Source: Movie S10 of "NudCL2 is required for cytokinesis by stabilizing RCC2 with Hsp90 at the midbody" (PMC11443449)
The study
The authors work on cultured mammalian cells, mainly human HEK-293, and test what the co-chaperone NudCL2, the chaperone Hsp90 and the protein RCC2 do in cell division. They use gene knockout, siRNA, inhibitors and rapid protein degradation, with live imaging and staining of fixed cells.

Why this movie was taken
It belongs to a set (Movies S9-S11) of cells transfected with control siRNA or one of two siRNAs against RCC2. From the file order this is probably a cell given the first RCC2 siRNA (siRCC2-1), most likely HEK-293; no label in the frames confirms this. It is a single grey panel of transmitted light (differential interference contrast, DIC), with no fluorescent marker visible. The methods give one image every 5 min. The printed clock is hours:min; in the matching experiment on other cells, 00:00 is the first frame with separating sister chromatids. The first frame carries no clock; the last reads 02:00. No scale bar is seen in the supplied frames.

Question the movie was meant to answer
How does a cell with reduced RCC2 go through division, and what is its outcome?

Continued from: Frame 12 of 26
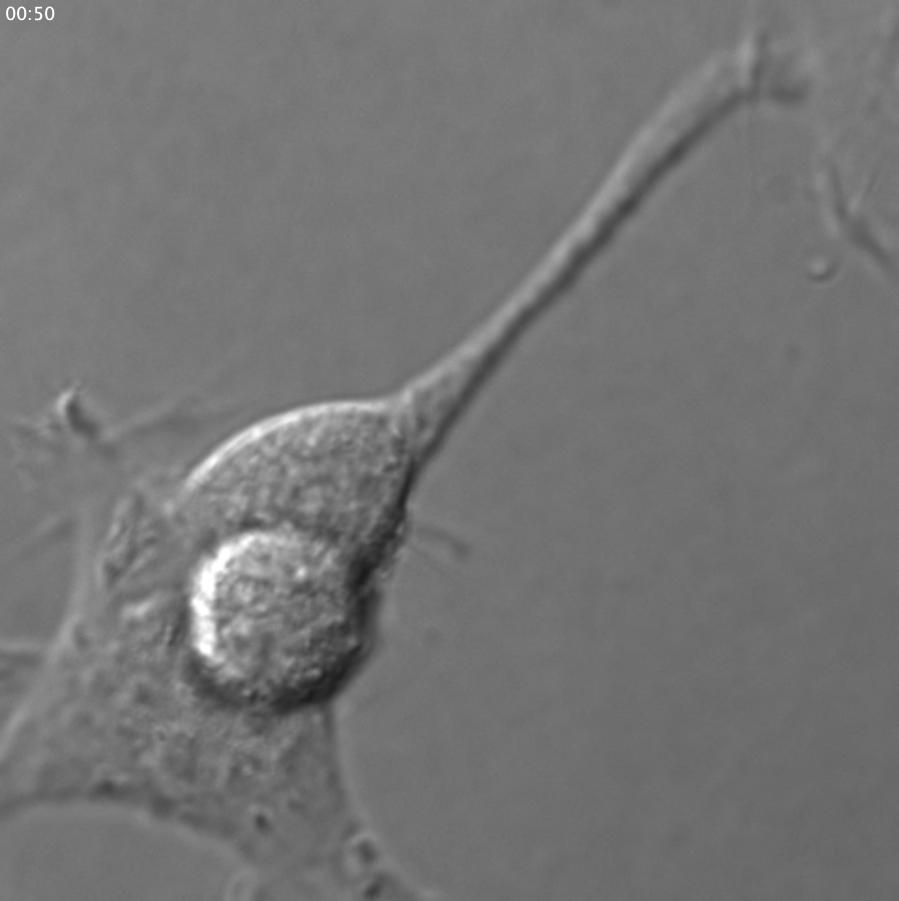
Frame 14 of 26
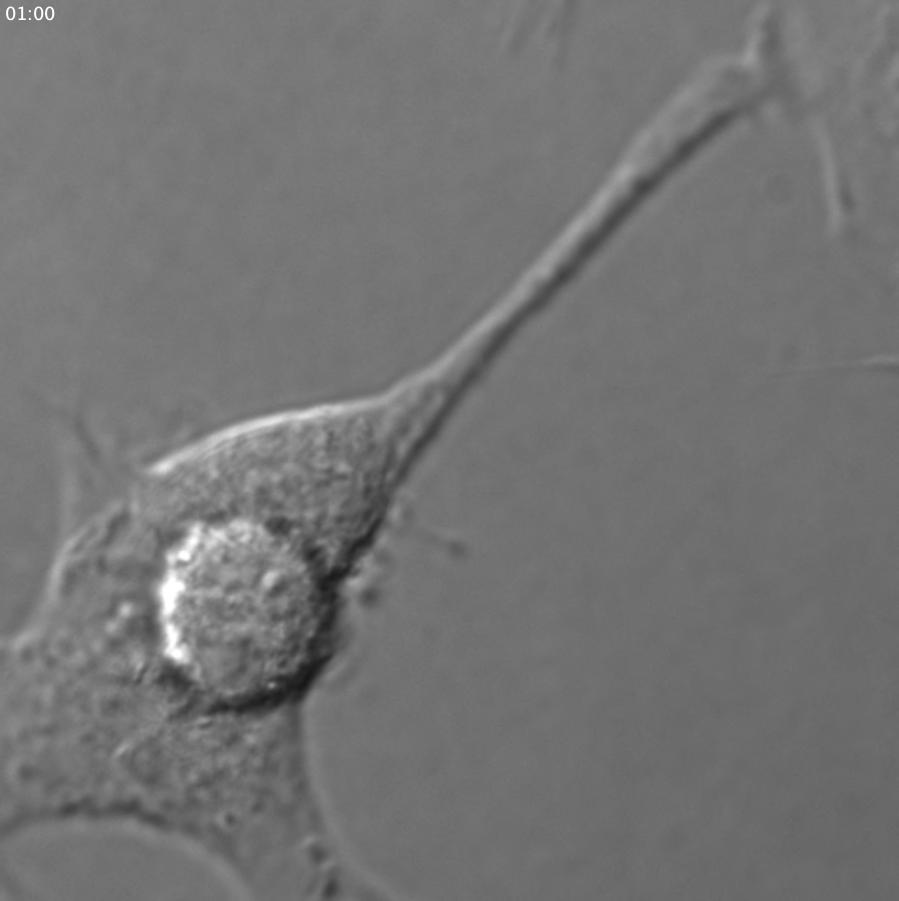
The upper daughter continues to flatten, while its sister stays rounded. The upper daughter's arc has dropped to a shallow slope reaching further over the neighbour, and its extension has thickened at the base and toward the tip. Cytoplasm is probably flowing into an anchored process as cortical tension falls and adhesion recovers.

The lower daughter is still compact, but its rim became beaded and then more ragged, with fine projections near its base and a faint skirt on its open flank. These are most likely small surface ruffles or retraction fibres, since the steep rim and round outline have not given way; the overlapping neighbour could contribute.

The ragged fringe beside the cleft has shrunk to a few small granules, while the fine fibre there persists. Retracted protrusions or shed membrane are likely; nothing identifies a midbody remnant. An hour after the clock's zero, the outer cleft remains, arguing against obvious furrow regression, but the bridge is still hidden and abscission unproven.

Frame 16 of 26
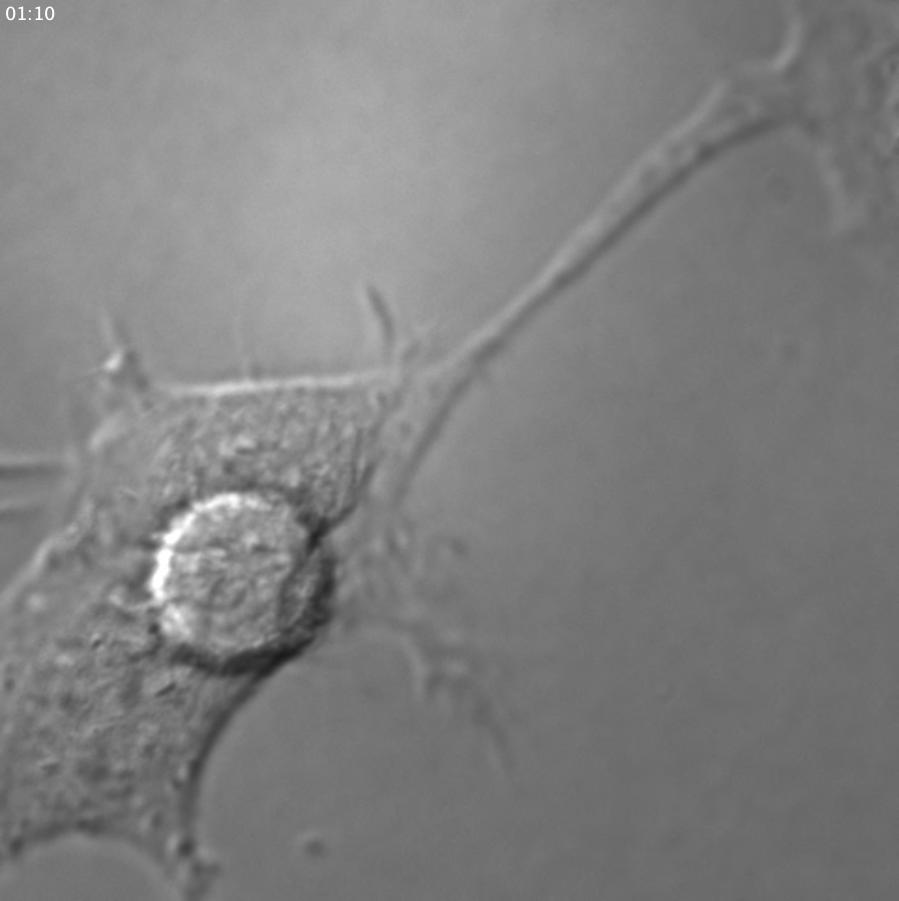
Respreading has shifted from slow flattening to active protrusion, and it is now strongest on the open side of the sisters' junction. Finger-like projections emerged there within five minutes, then gave way to a thin sheet tipped with long, branched fibres. Branched actin assembly, probably Rac- and Arp2/3-driven, would do this. Since RCC2 restrains Rac1 in other cells (PMC4179493), its loss could even favour such protrusion, but one cell cannot show that. The sheet runs from the upper daughter's flank past the lower one, so its owner is unclear.

The upper daughter's free edge has straightened between its two anchored corners, as expected of a contractile actin cable, and has sprouted filopodia-like spikes. Its extension has fanned out at the base, and its tip now meets the thin margin of a second spread cell, so the tip's apparent fan is partly that contact. Meanwhile the neighbour has withdrawn its margin beneath the lower daughter, perhaps freeing substrate.

The lower daughter remains round, its rim smoother again. A line again crosses its open side, probably an overlapping cell margin. The cleft's dark boundary persists, but abscission remains hidden.

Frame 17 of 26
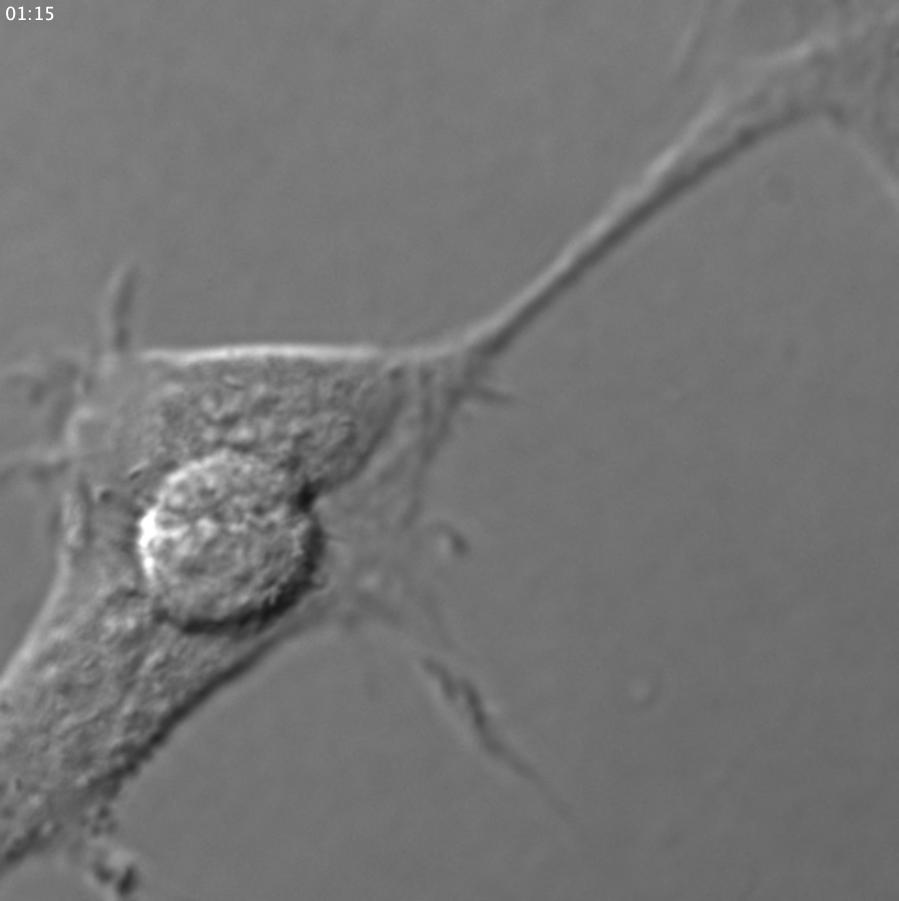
The spread daughter is now consolidating its new attachments under tension, while its sister remains round. The upper daughter's free edge stays straight and sharp between its anchored corners. The spike near the extension has gone within five minutes, while the one at the opposite corner persists, so these filopodia-like processes differ in how long they hold. The extension's base has narrowed, which suggests contractile pull; its far end looks broader, but there it now runs into the second spread cell, so growth of its own adhesive tip cannot be separated from overlap.

On the open side, the sheet persists with rib-like folds or actin bundles running toward the extension, supporting the upper daughter as its owner. Its branched fibres have resolved into one longer strand, though the strand's link to the sheet is faint, leaving active growth or a stretched retraction fibre possible. The neighbour has drawn in both margins, becoming narrower and straighter.

The lower daughter's rim facing its sister has softened, but a deep notch remains on the open side. This could be closer overlap or a slight focus change; it does not demonstrate fusion, and the bridge remains hidden.

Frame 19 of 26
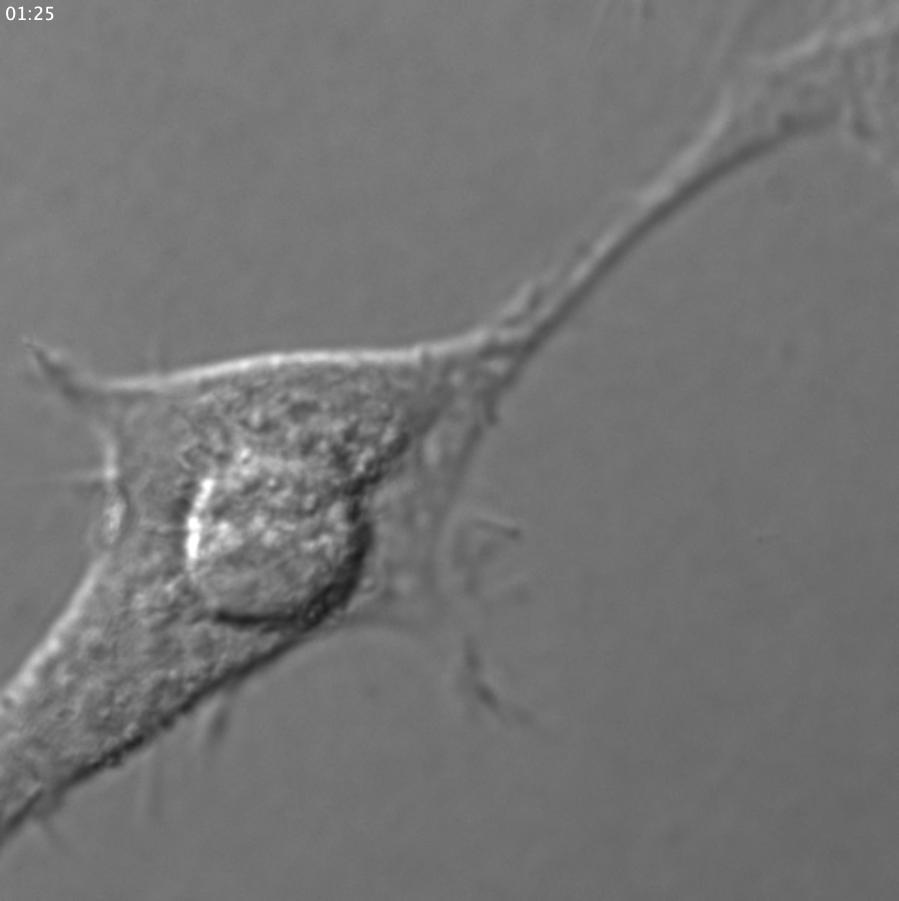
The boundary between the sisters is fading, which makes late furrow regression a serious possibility for the first time. The lower daughter's rim facing its sister softened first while the notch on the open side stayed deep. Within five more minutes the notch became a shallow, granular shoulder, and granules now seem to run from one daughter into the other. If the bridge was never cut, an unstable midbody or ring anchorage could let it widen and the cytoplasms rejoin, as expected if RCC2 supports late cytokinesis. The lower daughter flattening under or against its sister could look similar, and its other rims remain steep, so fusion is not proven. The border between the upper daughter and the neighbour cannot be traced either, although those began as separate cells, so a missing border in DIC is weak evidence.

The upper daughter keeps pulling on its anchors while this happens. Its sheet now ends in a concave arc, typical of a tensed edge between adhesions, and the long strand swung and shortened, which fits retraction better than growth. The lower daughter has shifted toward the extension, and the neighbour has put out fine fibres along its lower margin.

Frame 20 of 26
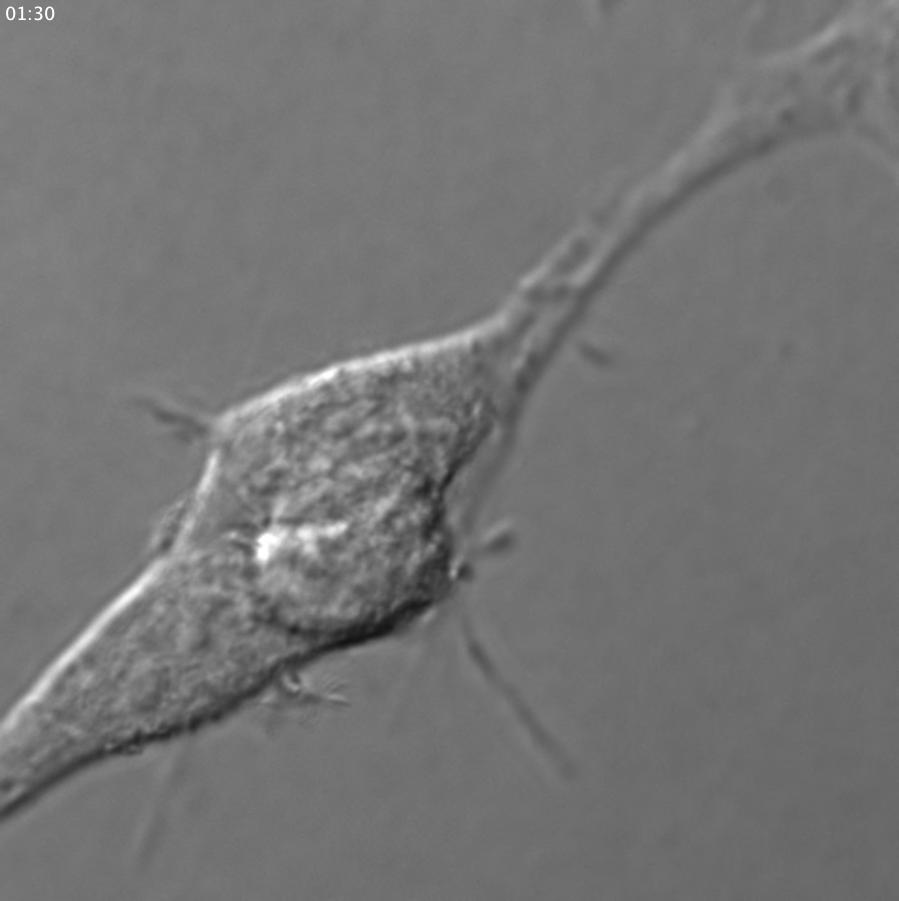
The paired sisters have abruptly drawn inward after the slow respreading. The corner next to the neighbour's upper margin has let go and moved toward the cell bodies, leaving a short tuft of fibres. On the open side, the thin sheet has shrunk to a narrow strip, with straight fibres and small knobs beyond it. Myosin II pull overcoming weaker adhesions would leave retraction fibres like these. The upper extension held, so it and its contact with the second spread cell probably now bear more of the load.

The lower daughter has lost its steep, round rim, and its body has shifted into the former sheet area. The open-side notch is now only a gentle dip, with granular cytoplasm looking continuous across it. The boundary had begun to fade before this contraction, so the pull may have hastened the change but did not start it. This strengthens the case for late furrow regression, perhaps through an unstable bridge, but a short, sharp crest still marks part of the boundary on the neighbour-facing side. It could be a remaining cleft or a membrane fold, so tight overlap of two flattened daughters remains possible.

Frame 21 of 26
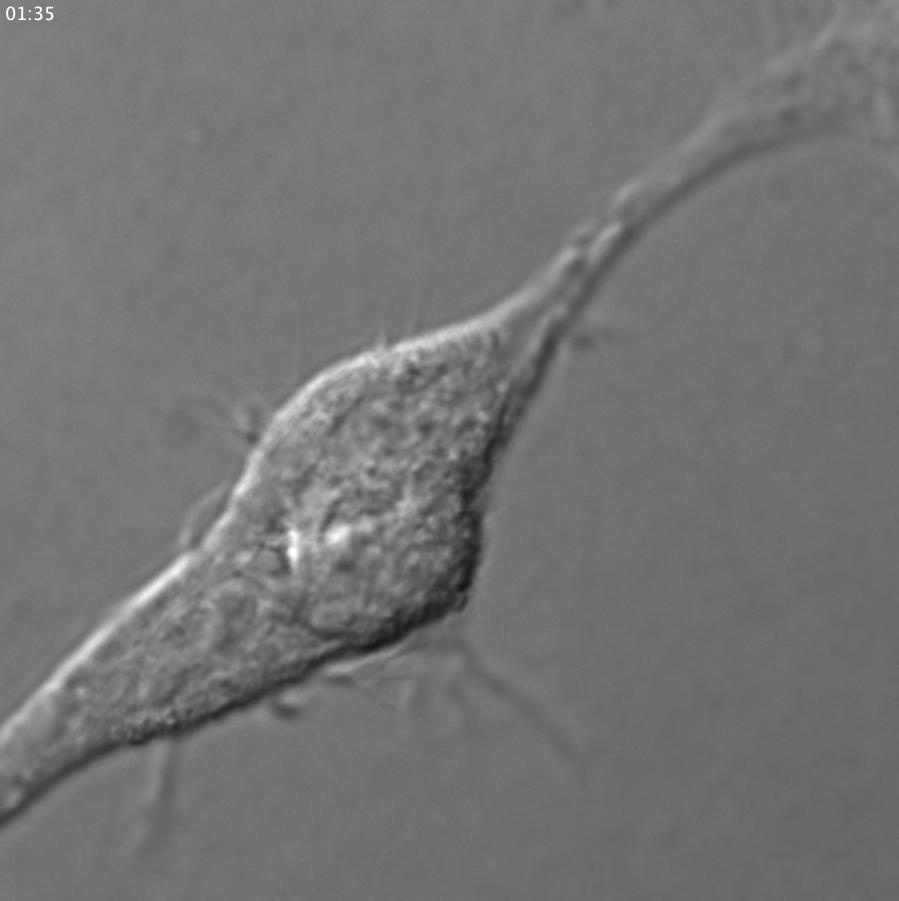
The two sisters now share one almost continuous outer contour, which fits late furrow regression but does not settle it. The gentle dip on the open side has straightened into a single flank running from the extension down past the former junction, and granular cytoplasm fills the region between the bodies. The crest that still marked the boundary has broken into two short pieces, as a remaining cleft or fold would if it were opening out. An uncut bridge losing its midbody or ring anchorage could widen this way. Two flat daughters pressed together remain possible: in a sister film, probably with the second RCC2 siRNA, a sharp line still divided the pair after the outer outline had become smooth. Without a membrane or DNA marker, two nuclei in one cell are not shown.

Contraction also continues: the corner near the neighbour has rounded away, leaving a tuft of fibres at its edge, and the open-side strip is almost gone. The extension still holds, so the joint body is tapering into a spindle shape between it and the neighbour. A few fine spikes on the free edge show that actin protrusion persists.

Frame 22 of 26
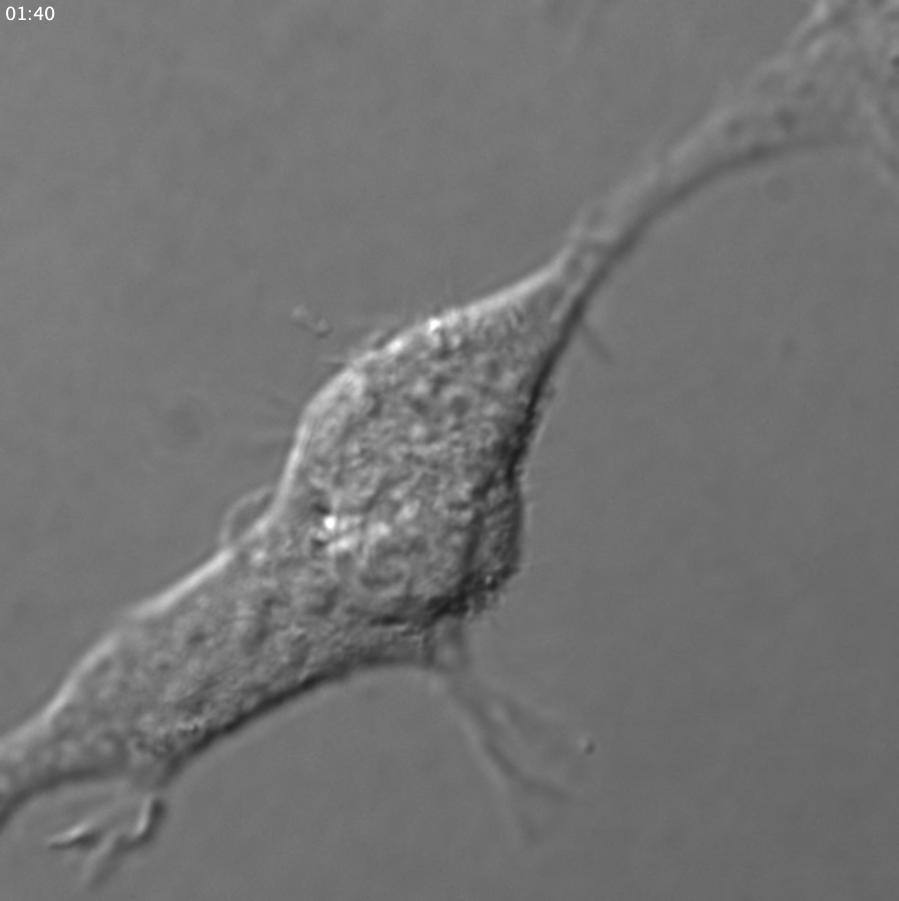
The contracting sisters have begun to protrude again, this time along their open side. A thin, finely ribbed ledge now extends past the dark edge of the thick body at its lower corner. At the same place, the single long fibre has become a branched bundle, and a flat sheet with a concave free edge spans from it to the neighbour. New actin assembly between tensed adhesions probably explains this, although the sheet could belong to the neighbour, whose straight lower process has become a cluster of stubby, branching fingers.

Pull toward the extension continues, with the joint body shifted that way. The tuft on the opposite edge is gone, leaving only faint fibres, so the last hold at that corner has been given up.

The sisters' shared contour has not re-cleaved, so regression remains the favoured reading. The crest has shrunk to a compact, highly refractile spot with smaller granules beside it, which could be a closing fold, a vesicle or a midbody remnant. Tight overlap is still possible, and two nuclei cannot be distinguished.

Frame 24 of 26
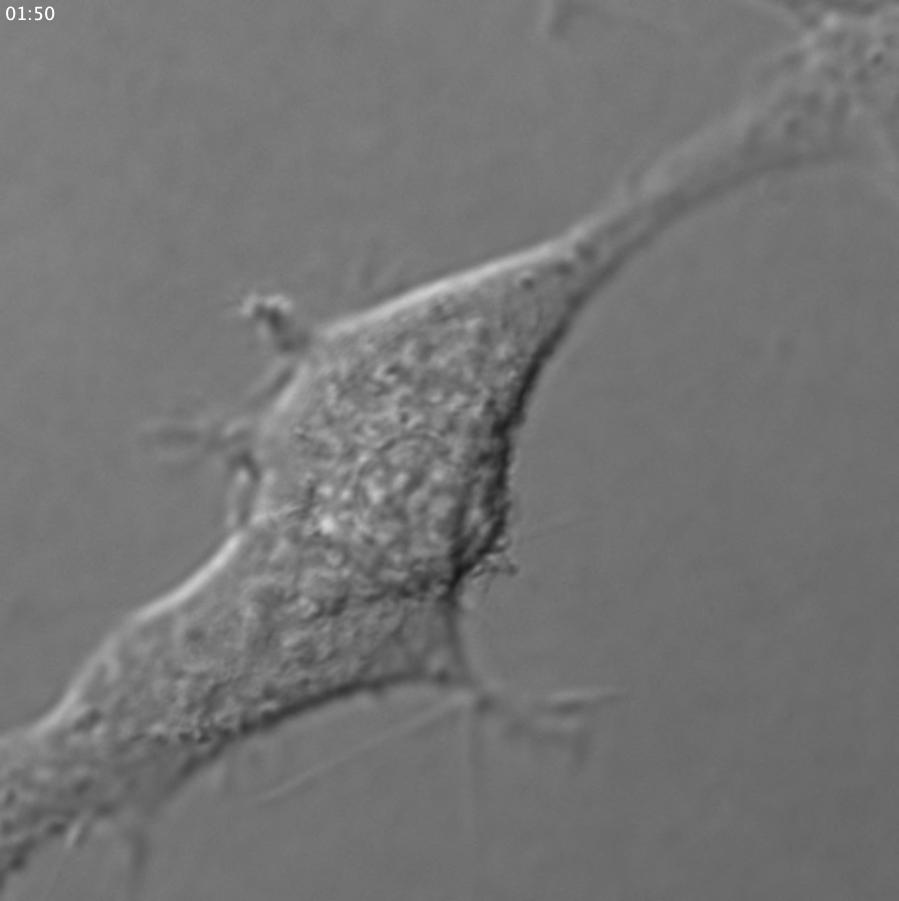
The joint body has resumed respreading, now on the side it had earlier pulled away from. Within five minutes forked, finger-like protrusions emerged from its rounded flank near the neighbour's upper margin. The flank then filled out into a broad corner, the upper fingers condensed into a ruffled knob, and the edge between that corner and the extension pulled straight. This order fits actin protrusion finding new grip, followed by myosin tension across the new anchor.

The body has also flattened, its steep, bright rim giving way to a thin margin. A faint oblique line lay just above the old junction five minutes earlier, and a faint arc now lies in about the same place. The arc may be the envelope of a re-formed nucleus or what is left of a border between the sisters; a second nucleus cannot be identified. No outer cleft has returned, which still fits late regression but leaves tight overlap open. The refractile spot has dimmed to about two thirds of its earlier contrast among other granules, which does not identify it, and a focus change could contribute.

On the open side, the sheet joining the body to the neighbour has widened into a taut web, with thin, straight fibres radiating from its corner. The neighbour's finger cluster has collapsed to a stub.

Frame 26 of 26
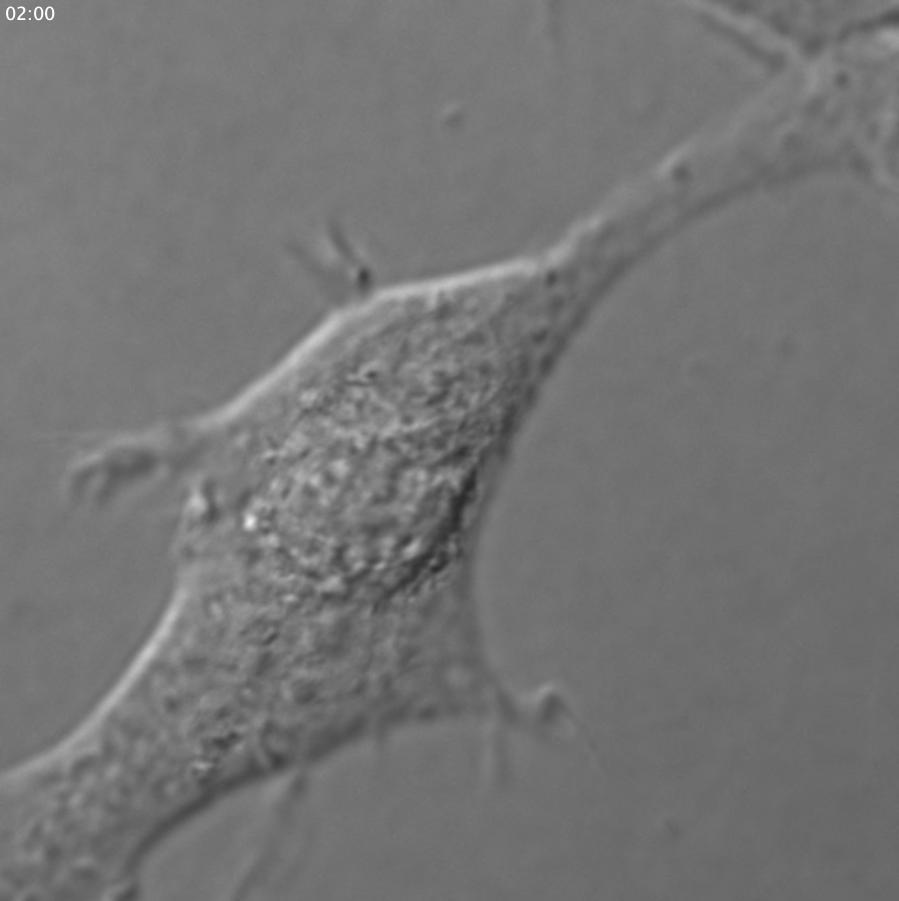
The joint body ends the film flatter and spread between several anchors. On the open side its steep, dark edge has shrunk and now lies inside a thin margin, which forms one smooth concave arc from the extension to the web's corner. Toward the neighbour's upper margin, the forked fingers gathered into one thick, branch-tipped process, and the edge behind it pulled straight. Actin protrusion followed by myosin tension probably explains both, while the web's radiating fibres have mostly retracted to a curled stub.

No outer cleft has returned two hours after the clock's zero, so a furrow that closed well and then regressed late, perhaps leaving a binucleate cell, is the likeliest outcome. A faint oblique line still crosses the granular mass, however, as one did near the old junction fifteen minutes earlier; it could separate two nuclei, or two overlapping sisters. The body's outline also runs without a visible break into the neighbour on one side and into the second spread cell at the extension's far end, so smooth contours here do not prove shared cytoplasm. Blaming RCC2 loss needs counted controls and a measured knockdown.

A compact refractile spot stands at the mass's edge, some distance from where the earlier one dimmed, so it may be a different object; a midbody remnant and a vesicle are equally possible.

